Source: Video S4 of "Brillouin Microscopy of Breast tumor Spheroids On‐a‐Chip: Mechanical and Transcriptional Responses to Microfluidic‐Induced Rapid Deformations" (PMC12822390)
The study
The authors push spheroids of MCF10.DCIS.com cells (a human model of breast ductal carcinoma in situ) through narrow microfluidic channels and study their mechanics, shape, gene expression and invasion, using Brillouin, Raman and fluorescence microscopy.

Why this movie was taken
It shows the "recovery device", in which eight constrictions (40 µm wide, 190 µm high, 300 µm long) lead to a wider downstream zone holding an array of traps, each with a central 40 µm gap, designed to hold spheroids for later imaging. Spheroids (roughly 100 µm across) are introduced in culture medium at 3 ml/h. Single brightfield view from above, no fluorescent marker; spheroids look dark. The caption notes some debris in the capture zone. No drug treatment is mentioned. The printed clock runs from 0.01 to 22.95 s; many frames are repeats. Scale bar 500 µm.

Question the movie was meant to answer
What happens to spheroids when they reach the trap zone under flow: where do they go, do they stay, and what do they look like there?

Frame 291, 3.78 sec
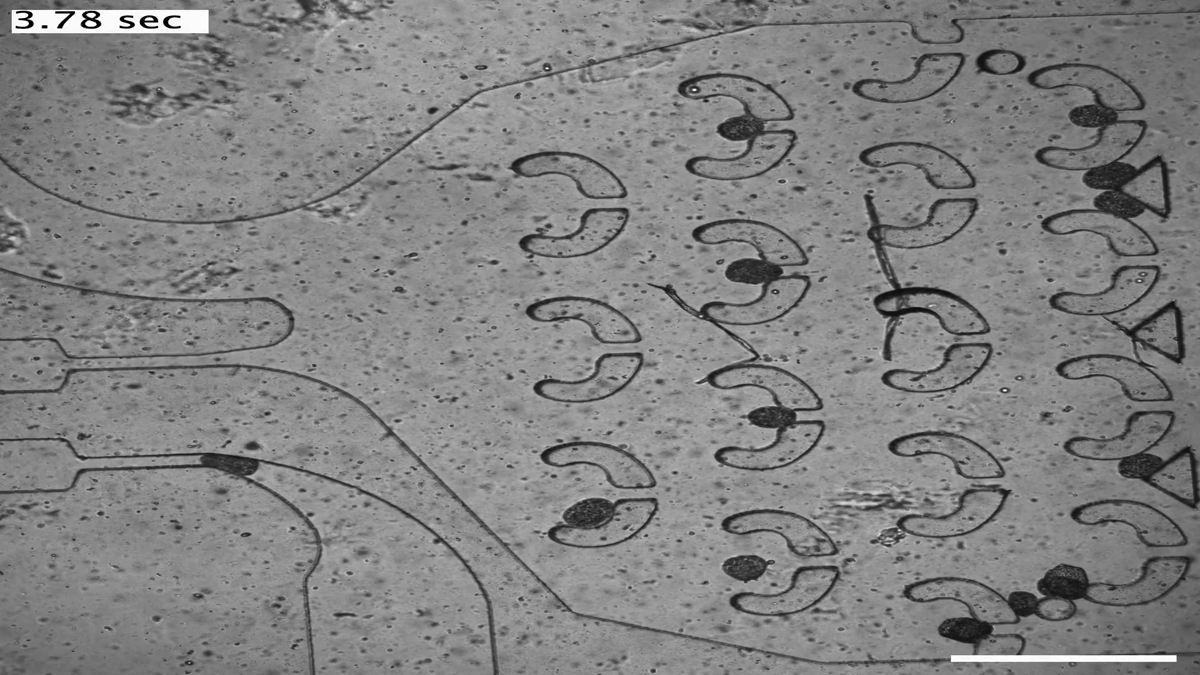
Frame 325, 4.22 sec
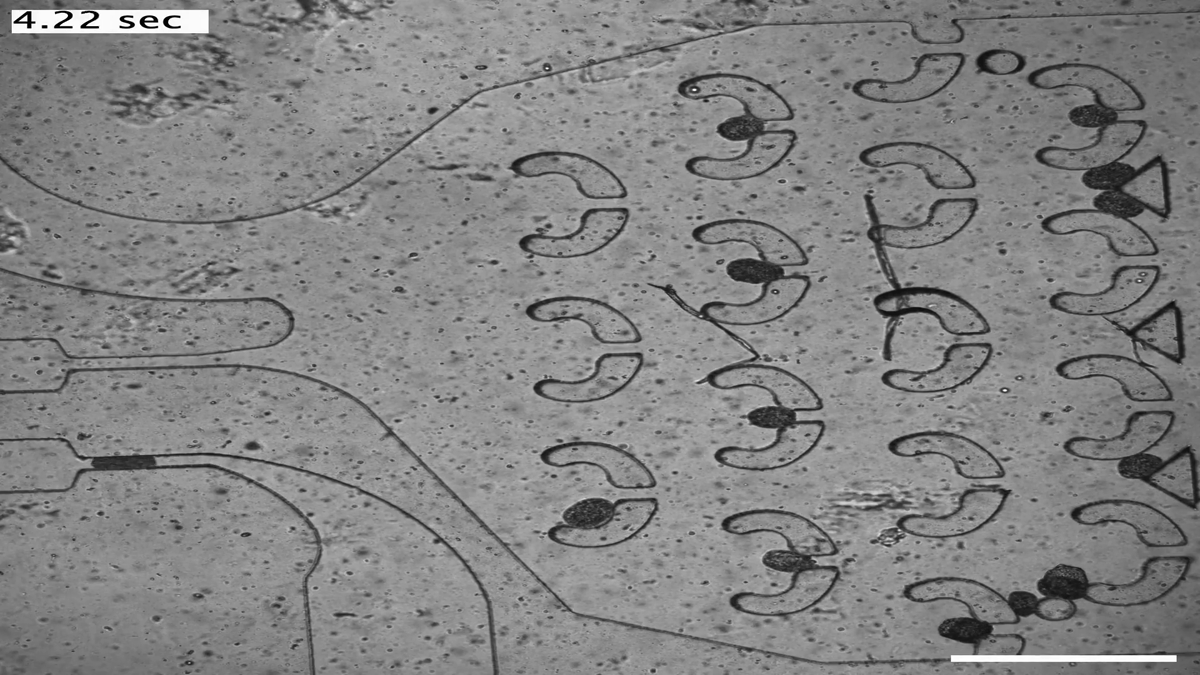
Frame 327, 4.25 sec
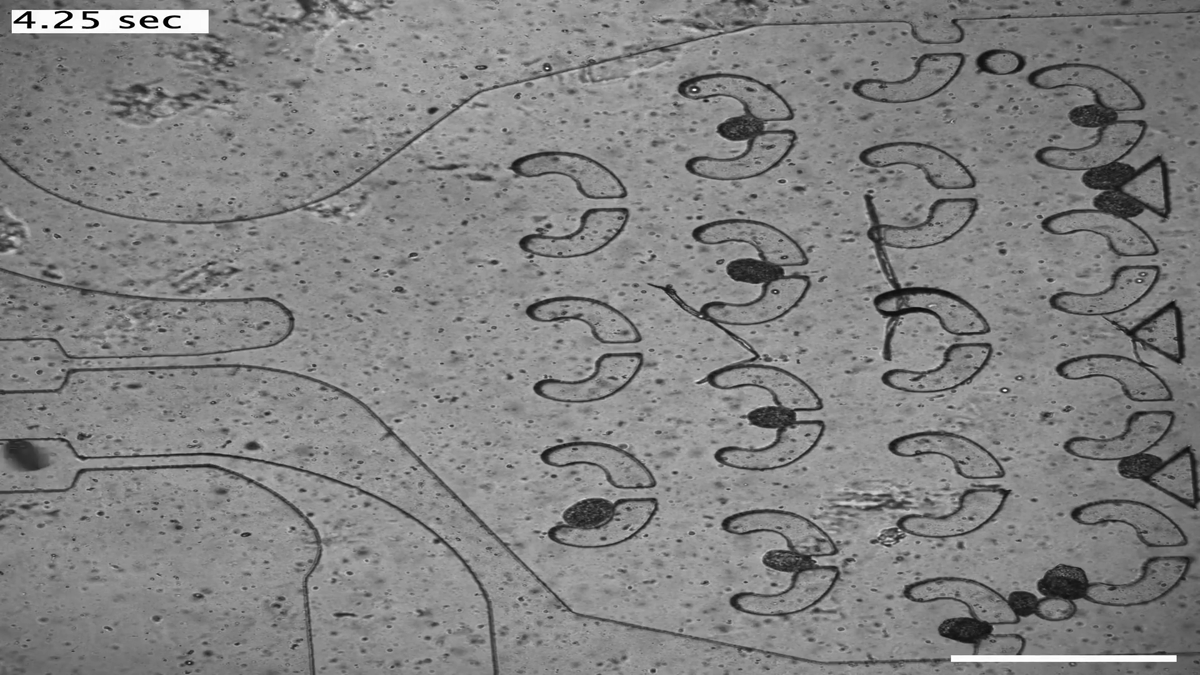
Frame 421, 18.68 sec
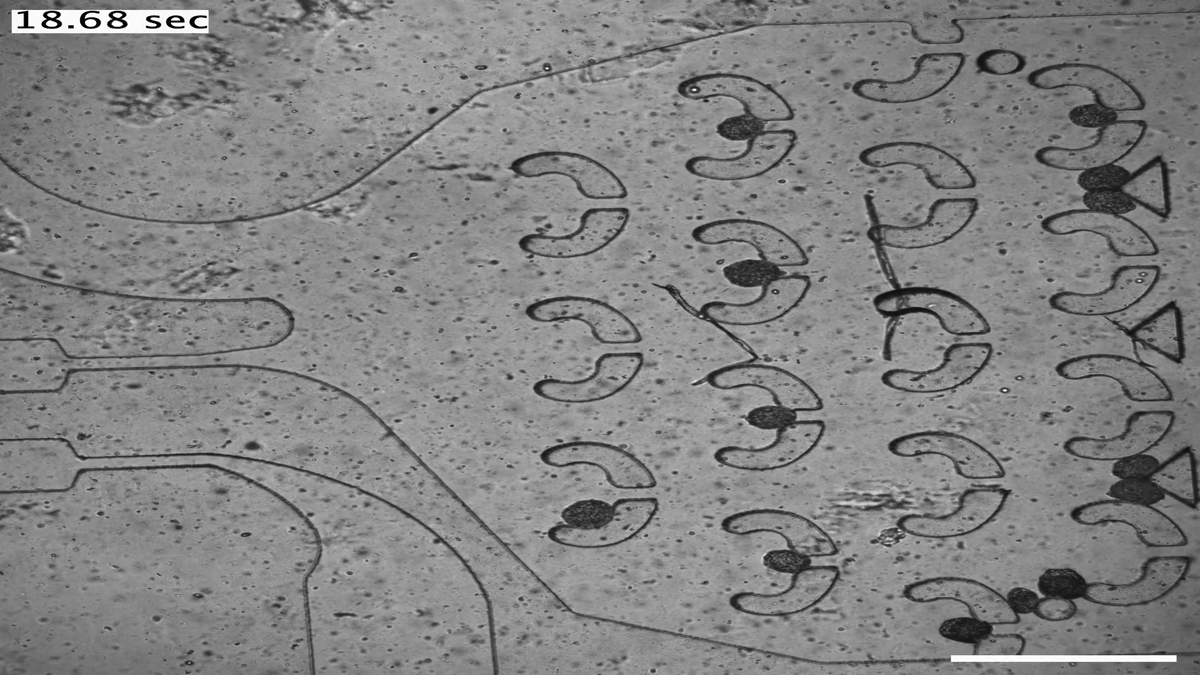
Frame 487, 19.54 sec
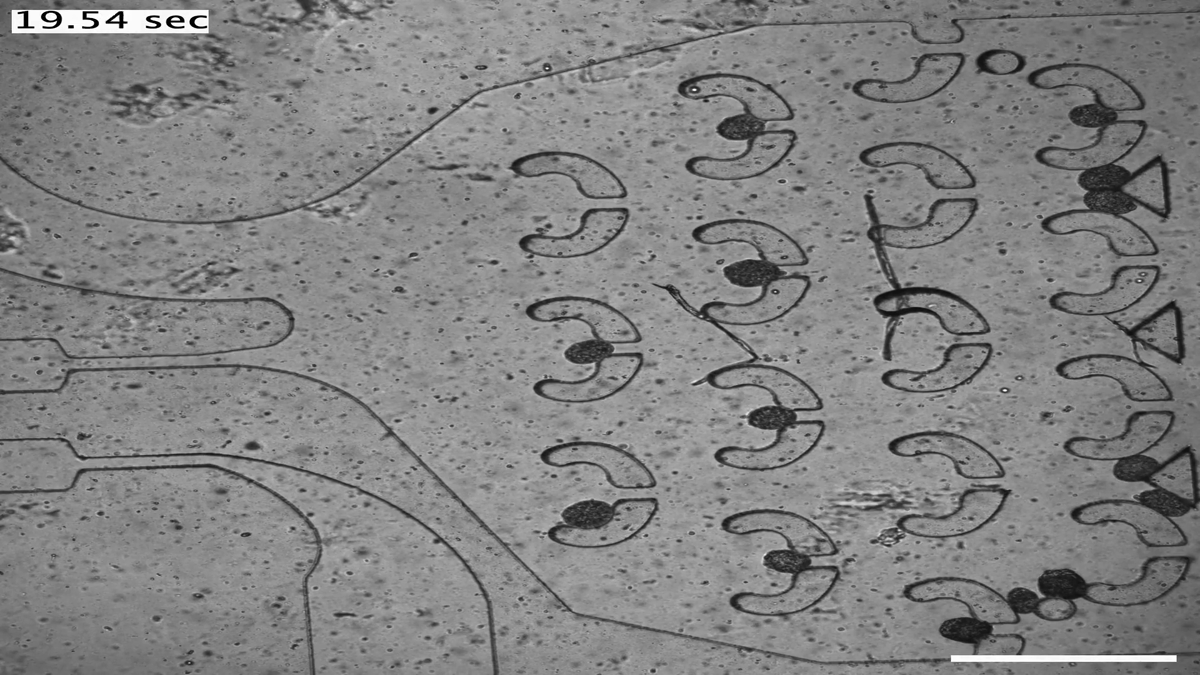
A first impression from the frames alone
Spheroids switch between broad and pale, and narrow and dark, as if disc-shaped after the constriction. Seen in frames: a broad pale spheroid at 3.34 s is much narrower and darker at the gap by 3.78 s. The one on the fibre at 20.99 s is narrow and dark, then broad and paler when free at 21.28 s. The spheroid reaching the middle triangular post narrows and darkens by 22.74 s. Established: cell volume cannot change this much in under half a second, and in brightfield a thicker light path usually looks darker. Inference: the 40 µm by 190 µm constriction squeezes tissue in width only, so it can spread along both length and depth. A spheroid might leave as a partly flattened tablet and look broad or narrow as it tumbles. This would explain several events with one retained shape and would mean the residual strain is oblate, not a simple stretch along the flow. Fresh compression at the trap or post remains a strong alternative.

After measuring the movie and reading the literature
Squeezed tumour spheroids appear to tumble like tablets
Downstream of a narrow slot, several drifting clusters of breast tumour cells switch between broad and pale and narrow and dark as a thick tumbling tablet would, but whether the slot made them flat was not tested.

Three things this claim needs could not be had: a side view, direct tracking of rotating texture (not run), and a freely turning spheroid before the slot (none seen). Tumbling is inferred, and the cause of flatness is untested.

The paper reports from top views that spheroids leave the constrictions elongated and round up in 10-20 s. This movie adds changing viewpoints. It must first be corrected for a vertical squash of about 1.78.

After correction the reader's observation is confirmed in all three events: broad and pale becomes narrow and dark, or the reverse.

The tablet reading is supported for two of the three. In event 2 the spheroid, having left the fibre, is broad, narrow, broad, narrow and broad again within about 0.4 s, with one reversal (f617-623) clear of any wall. Its long axis hardly moves (CV 3.8%) while the short axis predicts darkness (r = -0.92). Event 3 agrees (r = -0.95). A cigar would be darkest when round; a stretched body would change its long axis. A tablet of about 135 by 125 by at most 90 µm fits event 2.

Among 20 automatic tracks, 13 change area by more than 6%, and in 13 of 13 the spheroid is darker when more elongated, with the minor axis varying more than the major. Seven tracks hardly vary; five of those have the opposite sign, over a small range. Some tracks are fragments of one spheroid and brief wall contact was not fully excluded, so 13 is an upper bound on spheroids.

Event 1 is different. Its height falls from about 167 to 107 µm with area x OD steady (CV 1.8%), so tissue moves into depth. But its long axis changes, about 172 to 135 µm, and darkness does not rise with aspect ratio (r = -0.37). It begins at trap contact. Rotation and compression cannot be told apart there. Real pressing also occurs at the triangular post (168 x 77 µm).

The slot squeezes width only, and the authors model the spheroid inside it as 130 x 90 x 40 µm, so it is a plausible source of flattening. Flatness before entry remains open, because a control aspect ratio near 1.1 from above would also fit a disc lying flat.

The paper has the retained deformation and the unequal axes in the slot; I found no tablets or tumbling after exit in what I read. PMC11949850 reports retained deformation by 2D outline. What is new is modest: top-view aspect ratios just after exit may mix strain with orientation. Fast z-stacks of control and squeezed spheroids in free flow would settle it.

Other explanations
1. Fresh compression at trap, fibre or post. For: events 1 and 2 begin at contact, event 1's long axis shortens, and f653-659 at the post reaches 168x77 µm. Against: event 2 repeats and reverses in open flow. For event 1 about 0.5, possibly with rotation; it cannot be separated there, since both move tissue into depth and conserve area x OD. As sole cause of events 2 and 3, 0.07.

2. Stretching by flow. Against: long axis nearly fixed in the 13 varying tracks. 0.04.

3. Prolate body tumbling. Against: r(OD, aspect ratio) positive in 13/13 varying tracks. For: event 1 alone (r = -0.37, long axis disappearing) would allow a long axis turning into depth. 0.03 for events 2 and 3.

4. Focus, blur or vertical squash. The squash is real; the pattern survives correction, and a held spheroid is stable to 0.6% in area. Blur may feed the early frames of event 1's track (f249-251). 0.03.

5. Flat before entry (24 h in microwells). Not excluded: a control aspect ratio near 1.1 from above would also fit a disc lying flat. 0.35 as main source of flatness.

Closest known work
PMC12822390 (source, opened): same spheroids; retained elongation after exit from top views and three unequal axes in the slot. What is left as new: the outline-and-darkness evidence that some spheroids in the capture zone are tablets seen at changing angles.

PMC11949850 (nearest other paper, opened at passages): ovarian cancer spheroids leave a microchannel deformed, with type-dependent recovery, measured by 2D aspect ratio and minor axis. Same: retained deformation after a constriction. Differs: the passages read give no 3D shape or tumbling.

PMC10045894 (search listing only, not opened): spheroid aspiration chip.

Tumbling of non-spherical bodies in shear is established knowledge (from memory, no source opened).

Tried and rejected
A stretch factor of 1.43 from the constriction width was replaced by about 1.78. First tracking lost events 1 and 3 and was redone. The first all-track run returned no output and was rerun. Conservation of area x OD, the reader's test, holds well in event 1 and roughly elsewhere (CV 4.9-5.4% in events 2 and 3; 7.3% on the fibre, where the log-log slope is -1.34), but cannot separate tumbling from volume-conserving deformation. Event 1 as evidence for a fixed oblate shape was dropped at the final check because its long axis changes. Not run: texture tracking for rotation. s003 was refused.

